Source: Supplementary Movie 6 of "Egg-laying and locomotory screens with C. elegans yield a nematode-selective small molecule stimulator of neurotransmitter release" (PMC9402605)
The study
The authors screen a library of small molecules on the nematode C. elegans, first for effects on egg-laying and then for effects on movement, looking for compounds that could be used against parasitic nematodes.

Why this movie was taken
It is one of a set of example movies from the movement survey. It shows wild-type (N2) worms on solid agar medium, in plain transmitted light with no fluorescent marker. The clips follow one another and are labelled in the frame: first a control with 1% DMSO (solvent only), labelled 'control backing response', and later worms on 60 µM wact-38, labelled 80 min of treatment. In the survey, young adult or late fourth-stage larval worms were placed on medium containing the compound. In related scoring in the paper, backing is tested by touching the head with a platinum wire; whether each clip shows such a touch is not stated. Scale bar 100 µm (printed as 'µM'). The frame interval and playback speed are not given, and many frames are repeats.

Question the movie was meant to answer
How do worms on wact-38 move and respond in a backing test, compared with worms on solvent alone?

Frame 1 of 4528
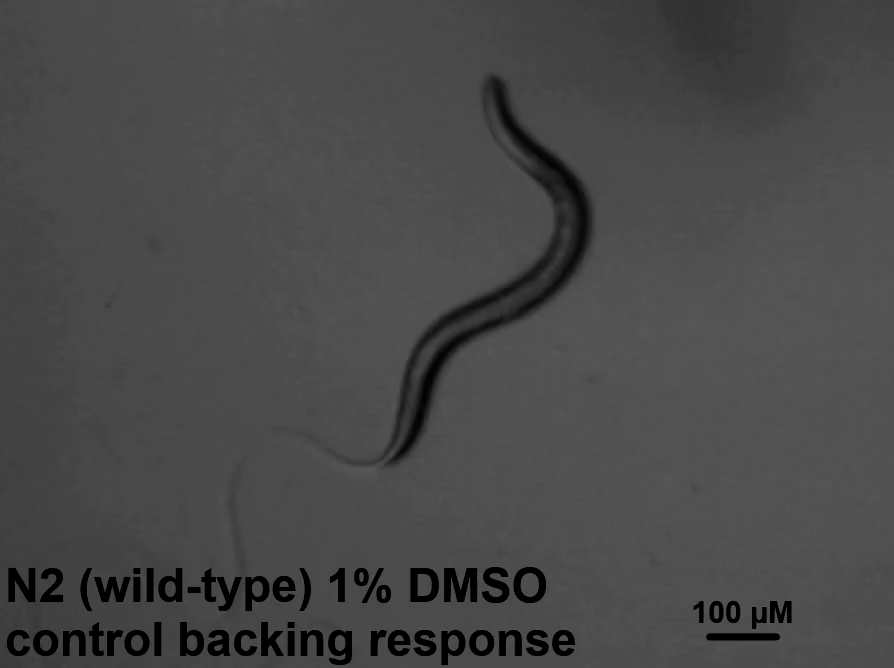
The animal is a wild-type worm on solvent alone, and it holds the alternating bends of a normal crawl, so its motor system appears intact. From other work, four strips of body-wall muscle bend the worm dorsally and ventrally against a pressurised, elastic cuticle. Cholinergic motor neurons excite muscle on one side while GABAergic neurons relax the opposite side. B-type cholinergic neurons drive forward crawling, with waves running head to tail, and A-type neurons drive backing, with waves running tail to head. Touch to the head excites mechanosensory neurons, which recruit AVA, AVD and AVE command interneurons to switch the body into reverse, an escape response.

The backing test therefore probes the whole path from sensation through circuit to muscle, and wact-38 could act at any step, so a failed response alone would not locate the target.

Here the body carries deep, smooth bends in opposite directions, with neither the shortening of hypercontraction nor the limp straightness of flaccid paralysis. The blunter end is probably the head, and the opposite end tapers to a fine tail. A faint curving line continues beyond the tail, probably a track pressed into the agar, suggesting that the worm arrived crawling forward. One frame cannot show its present direction, and no wire is visible.

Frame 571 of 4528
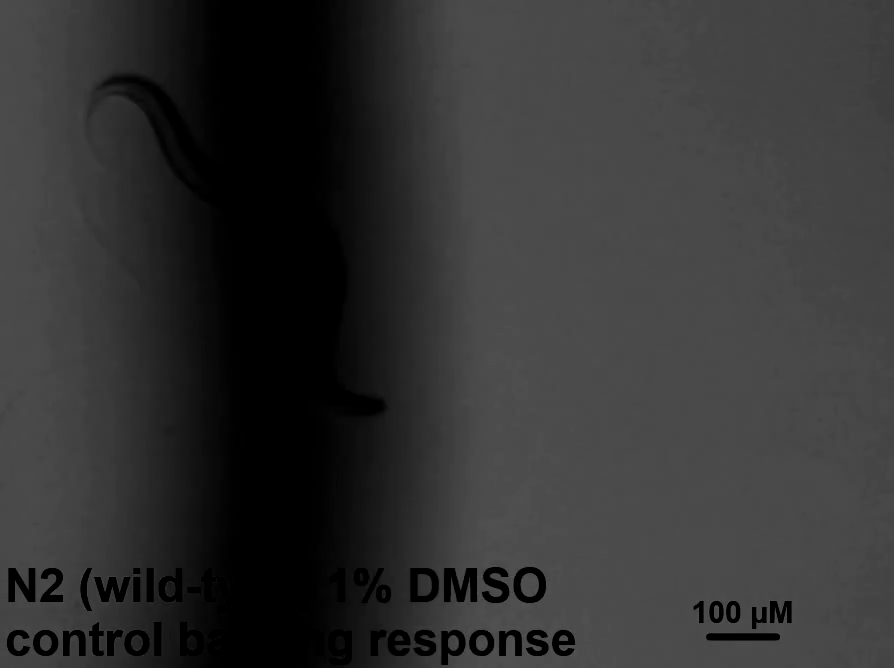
The solvent-treated worm runs what looks like a complete escape sequence: it crawls forward, backs away from an object at its head, then turns and points its head the opposite way. The leading blunt end supports the earlier head assignment. A dark tool, probably the wire, comes close to the head, though contact itself is not resolved. The body then shifts tailward while keeping its bends, as expected if AVA, AVD and AVE have handed control from B-type to A-type motor neurons.

The head next curls deeply and crosses the tail in a loop, an omega-like turn. In other work, such turns follow long reversals and are usually ventral, with SMD and RIV neurons driving neck muscle and tyramine from RIM helping to couple reversal to turning. The loop then opens, leaving the head pointing away from where the tool was, while the tool, now over the mid-body, probably begins another test. DMSO alone therefore leaves the sensory-to-muscle path working.

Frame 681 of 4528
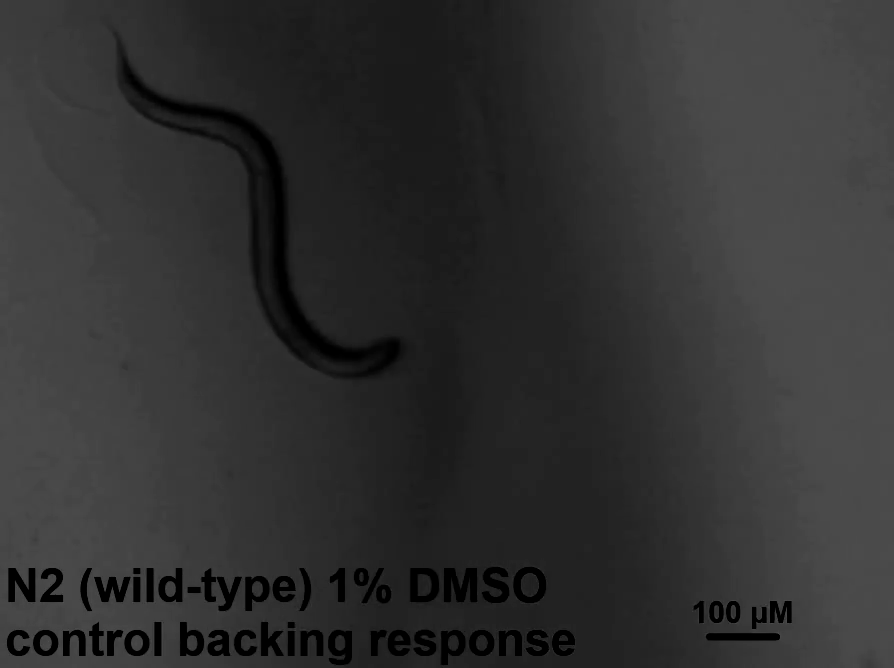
The solvent-treated worm resumes forward crawling after its turn, then probably meets a second touch and backs up again. At first the tail slides headward out of the old curve, leaving its groove in the agar, which supports reading the earlier faint line as a track. The tool then covers the head and comes into sharp focus, so it is probably near the agar surface, although contact is hidden.

As the tool lifts, the head draws back by roughly a tenth of a body length and the tail moves rearward along its recent path. Because both ends shift, the whole body is backing, not just withdrawing its head. In other work, nose or anterior touch neurons (such as ASH, FLP, ALM and AVM) drive this switch through AVD and AVA, which also suppress the forward circuit. A spontaneous reversal remains possible, but a repeat after the tool's approach favours an evoked response that has not habituated away.

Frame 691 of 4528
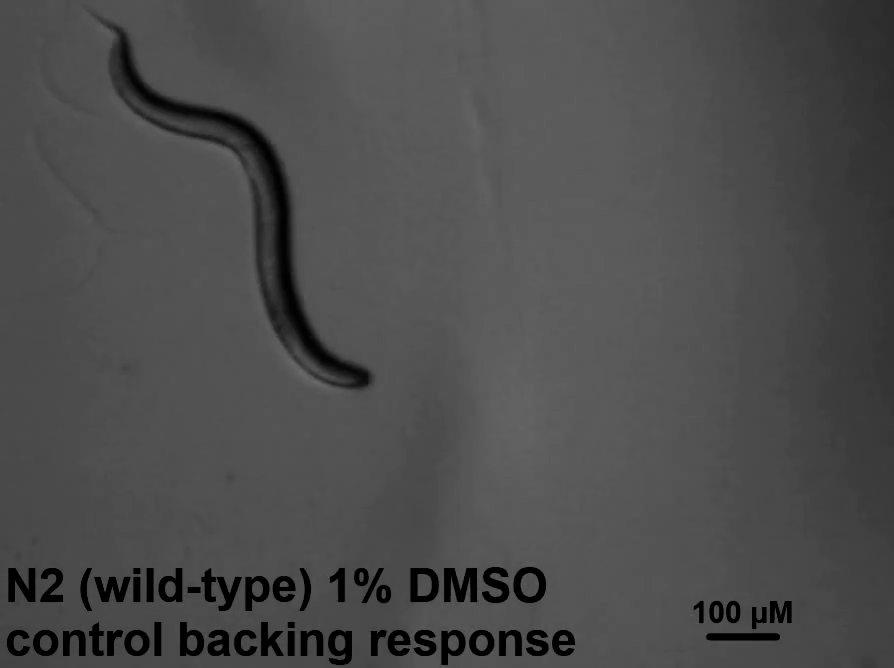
The solvent-treated worm keeps backing, now tail-first, as the blurred shadow that is probably the tool clears away from its head. The head has slid back by a bit under a tenth of a body length, roughly along the curve its own neck had just occupied, and the tail tip has advanced by a similar amount. Movement at both ends strengthens the earlier reading of whole-body reversal over a simple head withdrawal.

The mid-body bends stay nearly fixed on the agar while the body slips through them, so relative to the body they travel from tail to head. The tail flexes into a fresh bend as it leads. In other work, A-type motor neurons can generate reversal rhythm themselves, with posterior ones often leading, while AVA sustains and adjusts their activity. Backing that continues as the tool recedes probably reflects such persistent command drive, though the exact moment of contact is unseen.

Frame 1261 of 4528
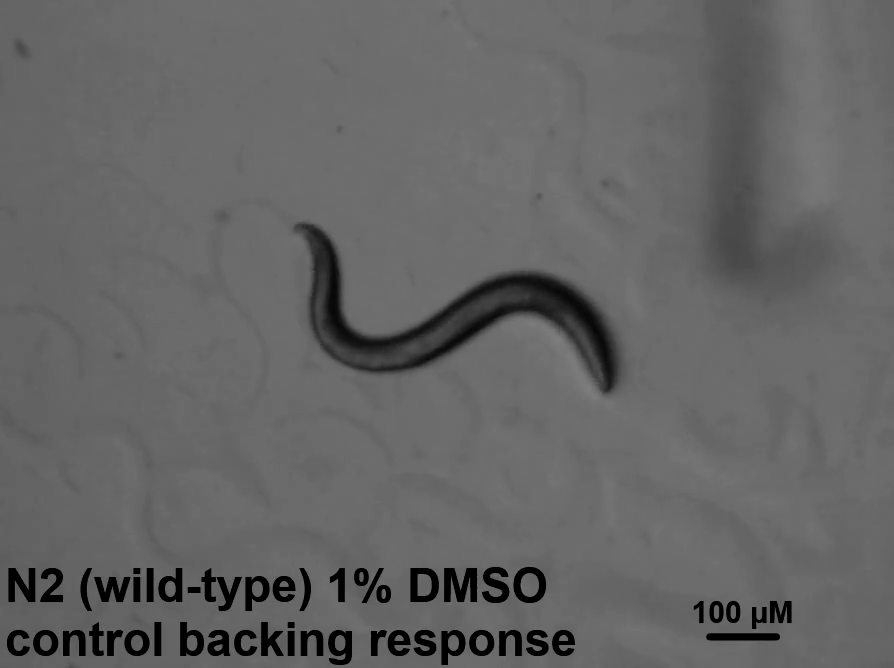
The solvent-treated worm completes its escape with a long reversal and then a turn. The tail leads while the head retreats along the body's own curve, with the bends nearly fixed on the agar, for about another six-tenths of a body length. With the tail almost parked, the anterior body then swings into a deep, open U that points the head back past the tail. This repeats the reversal-then-turn sequence seen earlier, again fitting an ordered handover from AVA-driven backing to neck-bending neurons; in other work, turns are likelier after longer touch-evoked reversals (PMC3614513).

A worm, probably a different one given the new track-marked field, then crawls forward until its head meets or passes under the tool. With the tool lifted, it has slid back about a quarter to a third of a body length, its tail returning along its recent groove. Touch is likely but hidden. Repeated, coordinated backing shows that DMSO spares both the response and the bending rhythm, the baseline for judging wact-38.

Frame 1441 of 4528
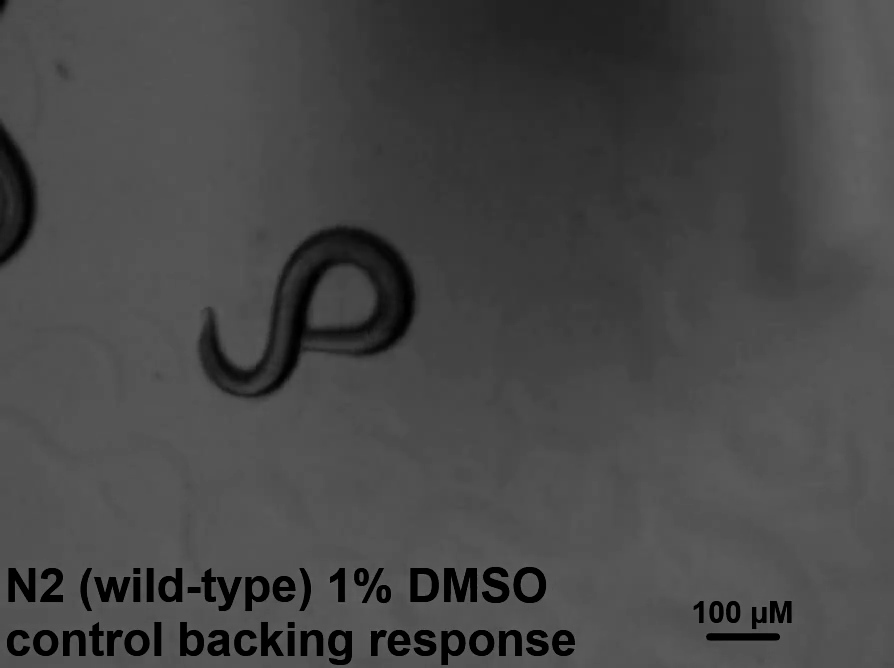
The solvent-treated worm carries the same reversal much further, then closes it with a full omega turn. Tail first, it backs about another two-thirds of a body length, roughly a whole body length in all; its tail forms new bends while the head retreats along the body's curve. The tool stays clear of the head, so AVA-centred command drive probably outlasts the stimulus.

As backing slows, the neck unbends from one side and flexes toward the other, joining the mid-body bend. One-sided contraction then spans roughly the anterior half, bringing the head against or across the body behind mid-length while the tail barely advances.

In other work, tyramine from RIM acts through SER-2 on VD neurons to reduce GABAergic inhibition of ventral muscle, permitting such deep bends (PMC3614513). That may apply here, although the ventral side cannot be identified. Such a tight coil, still coordinated, confirms that 1% DMSO preserves strong contraction and opposing relaxation. The head has not yet exited the loop.

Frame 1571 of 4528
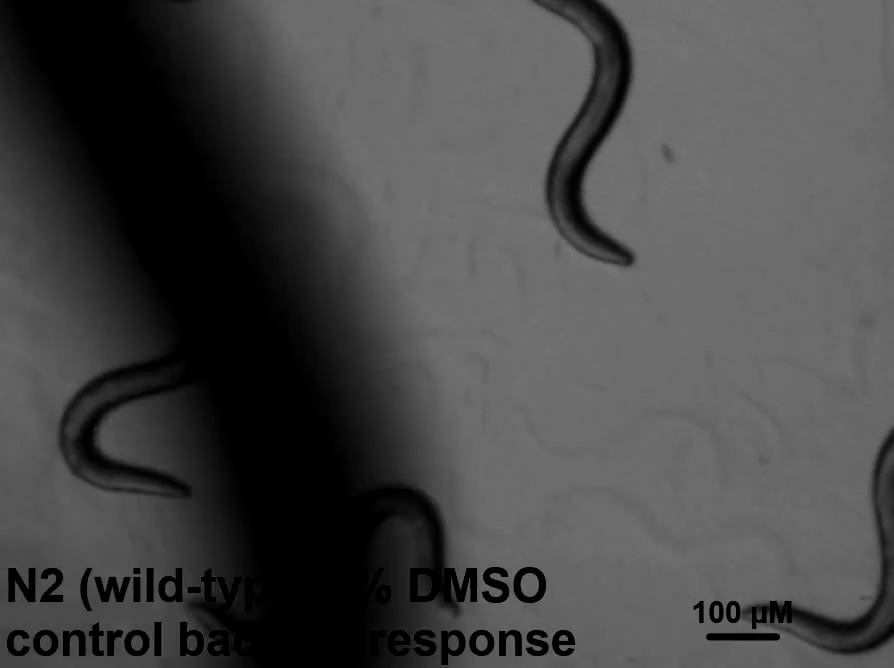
The solvent-treated worm completes its omega turn and switches back to forward crawling. Its head emerges past the tail and begins a fresh bend, while the fine tail is drawn into the loop along its old path. The crossed body straightens without sticking, so contraction on the loop's inner side can relax, and drive has probably passed from AVA back to AVB and the B-type motor neurons.

A new field, still under DMSO, then shows several worms moving in different directions. One draws a blunt end, probably its head, back along its own curve by about a quarter of a body length, with its bends nearly fixed on the agar, as in backing. A second leads with its blunter end and lays down a new bend while its finely fading tail follows, so it is crawling forward. A third, lower worm pushes out a thin, hooked end, probably its tail, so it probably backs as well.

The tool only sweeps past out of focus and does not settle at the first worm's head. Plate vibration, which in other work evokes backing through ALM and AVM (PMC3750945), could have acted, but a neighbour that keeps crawling forward argues against one shared stimulus. Spontaneous reversals or an unseen touch remain possible.

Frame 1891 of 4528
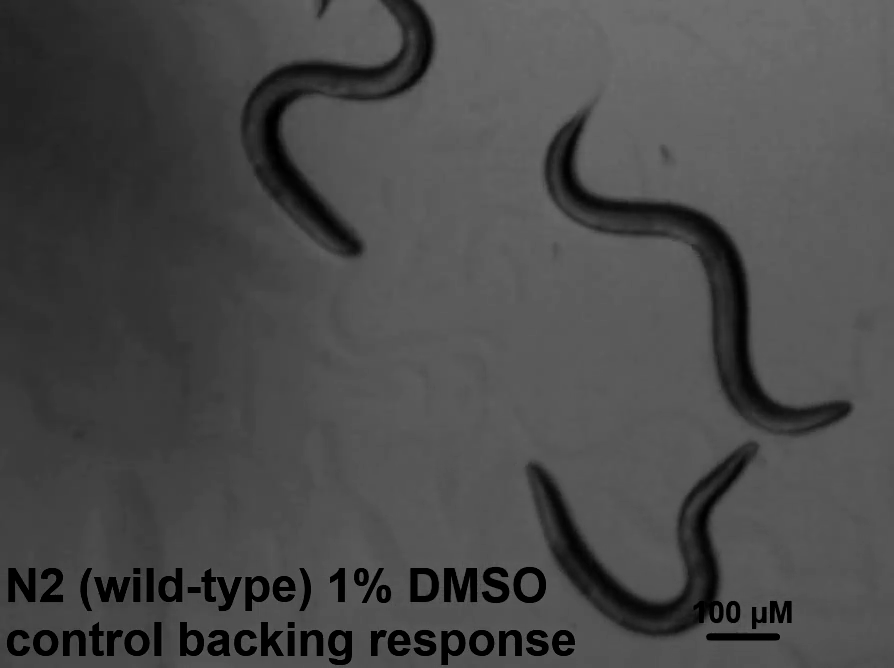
The solvent-treated worms now diverge: one ends its reversal and crawls forward, while another answers the tool with a reversal of more than a body length. The first draws its blunt end back a little further, then advances it in alternating bends for most of a body length. Its finely pointed tail follows through the old curves, confirming the earlier head assignment and suggesting that drive has passed from AVA to AVB.

The second worm first crawls on, head leading and a groove behind its tail, until the tool comes into focus over its head. Once the tool lifts, the worm travels tail first for roughly 1.2 body lengths while its head withdraws along the body's curve. The tail lays down each new bend and the rest of the body follows, as expected of a tail-to-head wave driven by A-type motor neurons. A lower neighbour, whose head end was probably also under the tool, backs too, its thin hooked tail leading.

The forward-to-reverse switch after the tool covers the head favours an evoked response, though contact itself is hidden. The backing continues after the tool leaves, so persistent command activity may sustain it. DMSO worms can therefore hold long, rhythmic reversals and also end them.

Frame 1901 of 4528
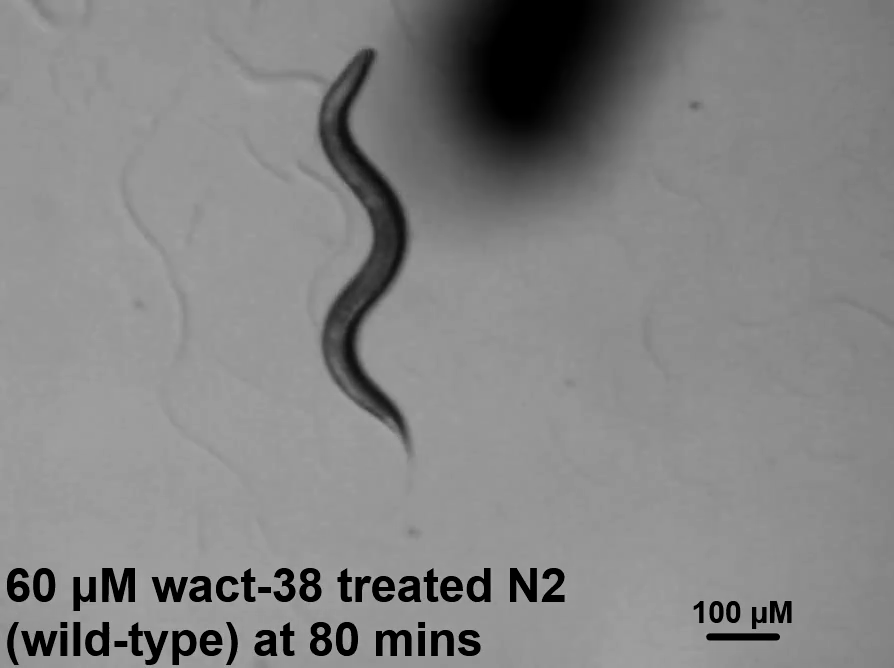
The movie now moves to a worm exposed to 60 µM wact-38 for 80 min, and this animal lies still on the agar while the tool swings in close beside its front half. Relative to the surrounding tracks and specks, its blunt end, probably the head, and its tapered tail have not clearly moved. The interval is very short and may include repeated frames, so stillness alone does not show paralysis, and no touch is resolved.

The body still holds alternating bends, somewhat shallower than in many controls, with no obvious shortening or limp straightening. Muscle tone is therefore not grossly collapsed or locked in hypercontraction. A held wave could reflect a normal pause, weak command or motor neuron drive, or muscle that cannot renew its rhythm; a retained shape can also persist passively on agar. Nearby grooves show that worms crawled here before, though not which worm or when. The response to the tool's approach will be the informative test.

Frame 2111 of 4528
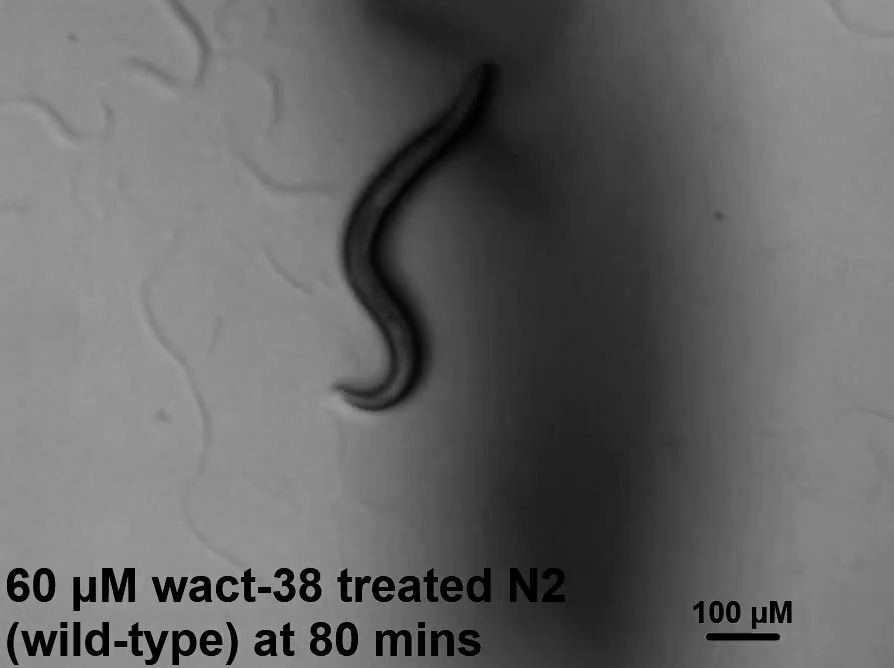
The wact-38 worm can still crawl and back after 80 min, so the stillness I noted earlier was a pause or too short a sample, not paralysis. Its neck flexes sharply toward the tool as the tail slides forward, and its head then meets or passes under the tool's edge. Afterwards the neck swings away and the tail shifts back slightly, by under a tenth of a body length at most, before forward crawling resumes and the worm advances under the tool again.

Once the tool lifts, the tail has been pushed rearward by roughly a tenth of a body length into a deep new bend that departs from its old path, while the mid-body bends stay nearly fixed on the agar. That fits the start of an A-type-driven reversal. Command drive, motor neurons and muscle therefore remain at least partly usable. The weaker first response could reflect wact-38, but gentle contact or normal variation could also explain it.

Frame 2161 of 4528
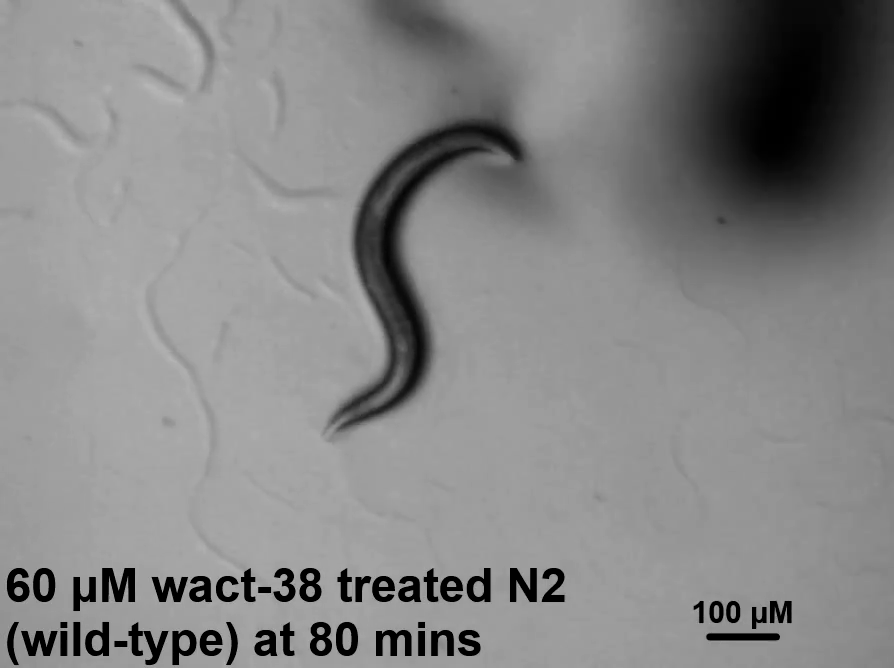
The wact-38 worm's backing is brief and soon gives way to head bending, so the drive for reversal starts but carries the body only a short way. As the tool withdraws, the head slips back by a bit under a tenth of a body length and the tail pushes out by about as much or less. The mid-body bends then hold nearly still on the agar.

The tail's hook next opens and swings the other way while the neck flexes into a deep arc that continues the anterior bend. Muscle at both ends can therefore still contract and relax, which argues against paralysis or locked hypercontraction here.

DMSO worms backed about two-thirds of a body length or more after the tool met the head, and then usually turned. The much shorter reversal could mean that wact-38 weakens sustained AVA/A-type drive or wave propagation through the mid-body, but one weakly stimulated worm could look the same. The neck bend may be the start of a turn or only a head swing. A smudge beside the head stays put after the tool leaves, probably a dent in the agar, so the tool likely pressed close by.

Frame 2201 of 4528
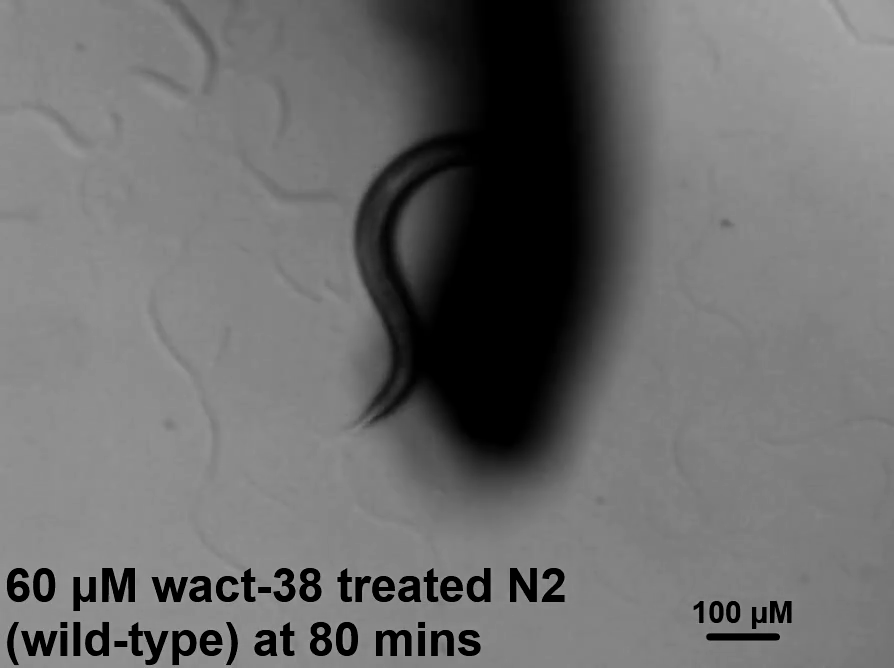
The wact-38 worm has gone back to slow forward crawling, so its short reversal ended without an omega turn. At first the body holds almost still while the tool comes down nearby. Then the head tip curls further along the neck's existing arc and the tail tip slides headward by roughly a twentieth of a body length, while the mid-body bends stay nearly fixed on the agar. Head and tail advancing together fit a handover from AVA to AVB and the B-type motor neurons, and the neck bend I left open now looks like the leading bend of a crawl.

The head crawls toward the tool rather than away, which probably means no effective touch has yet occurred. The tool then hides the head, while the exposed tail is still drawn forward, with no backing visible yet. Touch-evoked drive may simply not have had time to act, so this is not evidence of a failed response. The slow start could reflect wact-38, or a normal pause after a reversal.

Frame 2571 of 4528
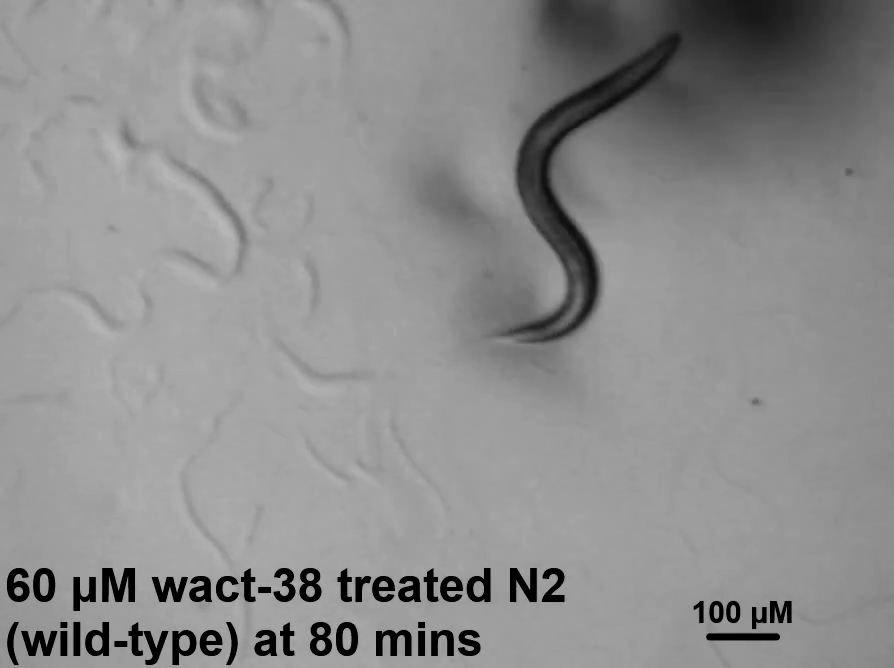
The wact-38 worm now crawls forward steadily, and no sustained reversal appears although the tool covers its head or front half several times. Measured against marks in the agar, it first advances about a fifth of a body length. It then pauses with its tail almost parked, or slipping back slightly, while the head swings to the opposite side near the tool. A tiny aborted reversal is possible there, but not clear.

The worm then travels more than half a body length, with the tail following the body's curve, a fresh groove behind it and the bends nearly fixed on the agar. This head-to-tail wave shows that AVB/B-type drive and alternating muscle contraction and relaxation still work, so its earlier slow start was temporary.

As the tool lifts, the head emerges still advancing, whereas DMSO worms often backed at this point. wact-38 may weaken touch sensing, AVA recruitment or A-type output more than forward drive. However, hidden or absent contact, or habituation, could also explain the missing response.

